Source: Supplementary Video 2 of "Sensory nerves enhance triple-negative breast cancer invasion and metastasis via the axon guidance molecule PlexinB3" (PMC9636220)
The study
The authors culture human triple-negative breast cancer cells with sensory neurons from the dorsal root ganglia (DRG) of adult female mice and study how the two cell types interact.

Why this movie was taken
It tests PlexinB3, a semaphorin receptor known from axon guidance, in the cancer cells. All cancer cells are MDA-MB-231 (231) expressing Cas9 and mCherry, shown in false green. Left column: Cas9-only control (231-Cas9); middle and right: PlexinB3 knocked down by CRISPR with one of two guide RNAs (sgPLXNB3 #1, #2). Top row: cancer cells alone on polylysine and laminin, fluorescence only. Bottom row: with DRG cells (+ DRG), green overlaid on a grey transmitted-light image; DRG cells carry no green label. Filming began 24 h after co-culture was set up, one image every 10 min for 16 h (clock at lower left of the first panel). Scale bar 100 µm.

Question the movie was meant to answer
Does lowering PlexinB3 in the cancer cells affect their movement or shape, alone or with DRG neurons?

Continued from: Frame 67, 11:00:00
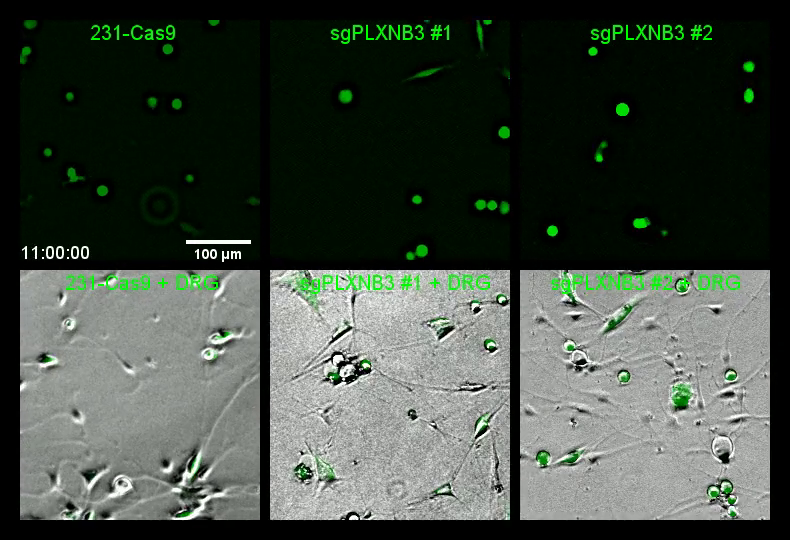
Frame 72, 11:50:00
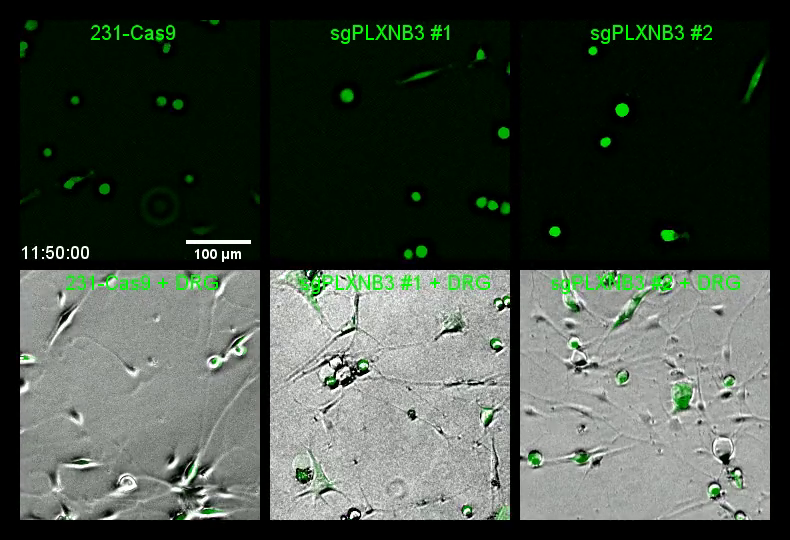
Cells that rounded after recoil keep their ability to polarise, and guide #2 cells alone show this best. The edge cell that was compact at 11:00 becomes a teardrop by 11:10, then a spindle of about 80 µm, so PlexinB3 knockdown does not stop it rebuilding adhesions and an actin-driven front. Lower in that field, a cell reaches out by 11:10 toward the mCherry-positive spot at its old tip, and the group then shifts about 40 µm to that site. The tip was therefore probably still attached, joined by a thread too thin to see, although a cell finding a shed fragment is possible.

Among controls alone, the two-lobed cell also stretches into a spindle, while a guide #1 spindle rounds.

With DRG cells, one guide #1 cell loses its long process and compacts, and another rounds after moving. The guide #2 cluster loosens as one cell elongates, and a nearby spindle shortens, still linked by a thin thread to a round cell. A control spindle moves over the neurites. Shape cycling thus spans every group.

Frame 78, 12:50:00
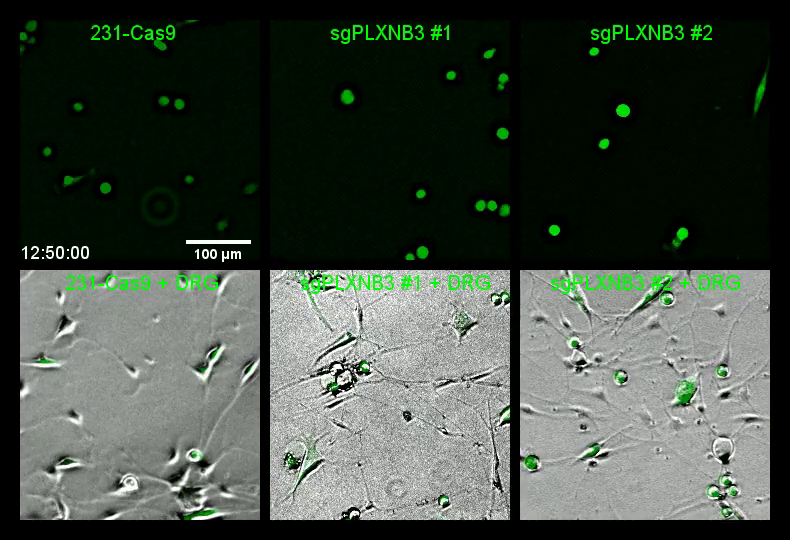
Two cancer cells in contact can lose their stretch together. In the guide #1 group alone, a neighbour elongates toward the long spindle by 12:20, and both stay stretched in line until 12:40. Ten minutes later both are compact: the former spindle is a sphere displaced almost 30 µm toward its neighbour, which has itself moved about 20 µm the same way. The spindle's far end therefore probably gave way and the neighbour drew in toward its own far anchor. A failed bond between the two would instead pull them apart, so tension shared along the line is likely, though coincidence is possible.

Loss of a tether again precedes repolarisation, now in a guide #2 cell with DRG cells: its thread to a round cell disappears by 12:10, it shortens, then spreads along an oblique axis by 12:20. The large ragged guide #2 cell is angular again. More round cells sit below the neuronal body; arrival is likely, but division cannot be excluded.

Control cells with DRG cells also cycle. The cluster of three opens out by 12:20; one leaves as a spindle by 12:40 while the other two stretch out still touching. Another control cell lets go of its neurite at 12:20 and stays round and refractile. A guide #1 cell at a neurite junction elongates and slides about 40 µm toward the neuronal cluster.

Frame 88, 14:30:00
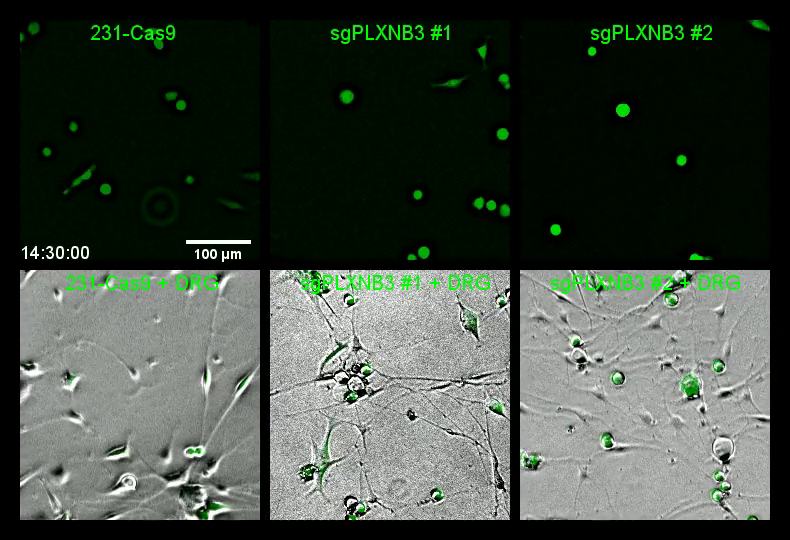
A control cell beside the neurites probably attempts to divide. After about an hour round and refractile, it lengthens by 13:30 and has two mCherry-positive lobes by 13:40. The waist between them is deepest at 14:00–14:10, then shallower at 14:30. Hour-long rounding followed by a furrow fits mitosis and cytokinesis, but a waist that fills in could be a furrow relaxing. Without a chromosome marker, an arriving neighbour or one lobed cell cannot be ruled out.

The two guide #1 cells alone that collapsed together both recover: one tapers by 13:40, the other flattens by 14:10 and is a spindle by 14:30. Recoil therefore left their ability to rebuild adhesions intact. Controls alone also spread late, with the lobed cell and two edge cells elongating after 14:10. A guide #2 sphere shifts about 120 µm without protrusions, again probably drifting.

With DRG cells, the upper star-shaped guide #1 cell narrows into a spindle, and the large one beside the ragged cell extends a long process. A guide #2 spindle instead rounds, and the angular one becomes compact again. Two control spindles slide along neurites while another rounds by 13:20, so shape still does not separate the groups.

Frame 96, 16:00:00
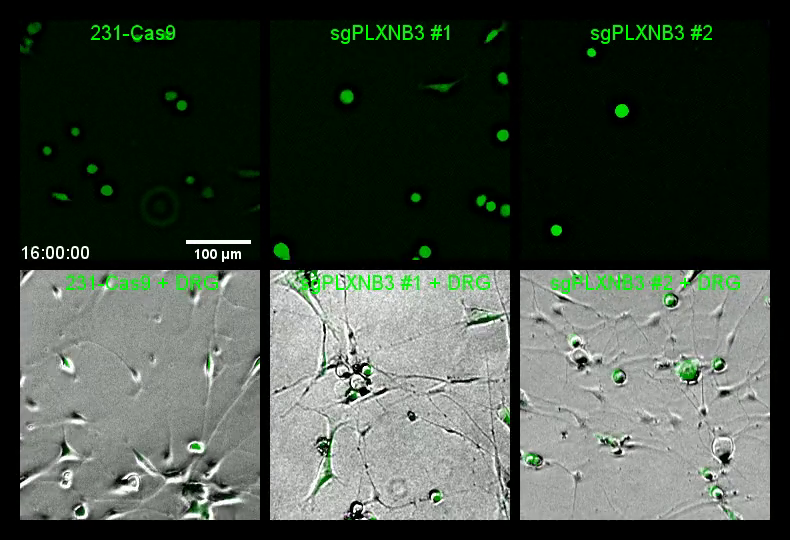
One control cell seems to abandon division while another pair separates. Beside the neurites, the waist between the two lobes has gone by 15:00, and one smooth, compact body remains at 16:00. After hour-long rounding and a furrow, this fits failed cytokinesis, which would leave one cell with two nuclei, although a single lobed cell or overlapping neighbours would look the same. Among controls alone, the lobed spindle instead gives way after 15:20 to a sphere and a small spindle roughly 60 µm apart. It was a single sphere before lobes appeared about 09:50, so these are probably daughters that stayed attached for hours, though two adherent cells remain possible.

Guide #1 cells still use neurites: one beside the neuronal cluster narrows, then elongates along the fibres toward the upper group. The former star-shaped cell turns its axis by about 90° by 15:40, and the ragged cell ends against its spread neighbour.

A round guide #2 cell with DRG cells flattens after 15:20. Alone, a guide #2 sphere drifts out without protrusions.

Lowered PlexinB3 thus permits spreading, repolarisation and neurite contact; any difference in speed or frequency needs tracking across many more cells.

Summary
MDA-MB-231 cells move by forming adhesions, extending a front and releasing the rear. When a grip fails, probably under actomyosin tension, they recoil into compact bodies. Many then respread along a new axis. This cycle appears in every group: a control cell with DRG cells loses its tail and rounds around 03:10–03:20, then is a spindle again by 03:40. The guide #2 spindle alone springs back about 75 µm between 10:20 and 10:30, and two guide #1 cells alone collapse together at 12:50, then recover by 14:30.

Neurites give cancer cells a surface to align on. A control cell lengthens along one by 03:40, and a guide #1 cell occupies a bundle from about 04:50 until it loses hold at 05:50. Other round cells gather beside neuronal bodies. Many cells cultured alone stay round and nearly static, while some spheres travel without protrusions, probably drifting. One control cell with DRG cells probably divides at 08:30–08:40, and a control cell alone may divide near 09:50. A third rounds at 12:20, forms a waist by 13:40 and loses it by 15:00, which fits failed cytokinesis.

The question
The movie answers partly. Lowered PlexinB3 clearly does not abolish spreading, protrusion or neurite contact: guide #1 cells show all three at 05:30, and guide #2 cells spread alone at 03:20.

What differs is the response to DRG cells. Counting cell outlines over all frames, about 15% of controls alone are elongated (length over 1.8 times width) against about 60% with DRG cells. Guide #1 goes from about 40% to 35%, and guide #2 stays near 17%. Median displacement per 10 min rises from about 1 to 5 µm in controls, but only from 2.6 to 3.9 µm for guide #1 and 2.4 to 2.8 µm for guide #2. This supports PlexinB3 helping cancer cells elongate and move in response to neurons, while knockdown alone does not slow or round them. Guide #1 remains mixed, with many elongated cells. One field per condition, few cells counted repeatedly, uneven DRG density and drift make this a direction of effect, not a firm size.

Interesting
First, some cells stay round throughout, including a large guide #2 sphere alone that scarcely moves from 00:00 to 16:00. That is too long for normal mitosis, so they may be poorly adherent, arrested or dying. I am confident of the persistence, not the cause. Viability, cleaved caspase-3 and phospho-histone H3 markers, with varied laminin coating, would separate these.

Second, round guide #2 cells remain clustered beneath a neuronal body from about 05:30 to 16:00, although membership changes. This could mean adhesion to the soma or its glia without onward crawling, or passive trapping. In other work PlexinB3 binds itself between cells and favours neurite outgrowth (PMC1215486), so a missing plexin–plexin contact with neurons is one guess for the blunted response. In pancreatic cancer cells, by contrast, knockdown increases motility (PMC7919786), so context probably matters. I am moderately sure of the association. Gentle flow, soma-sized beads, Sema5A blocking and a rescue with PlexinB3 unable to bind itself would test it, at matched neuronal density.

Third, some knockdown cells look unusually large, notably the ragged guide #2 cell with DRG cells, whose footprint grows from about 600 to 950 µm² by 05:30 and mostly stays there while its edge changes. Polyploidy is possible, and the control cell that loses its waist shows one route to it, so this need not come from knockdown; clonal variation could also explain it. My confidence is low. DNA content, cell volume and guide-resistant PLXNB3 rescue would help.

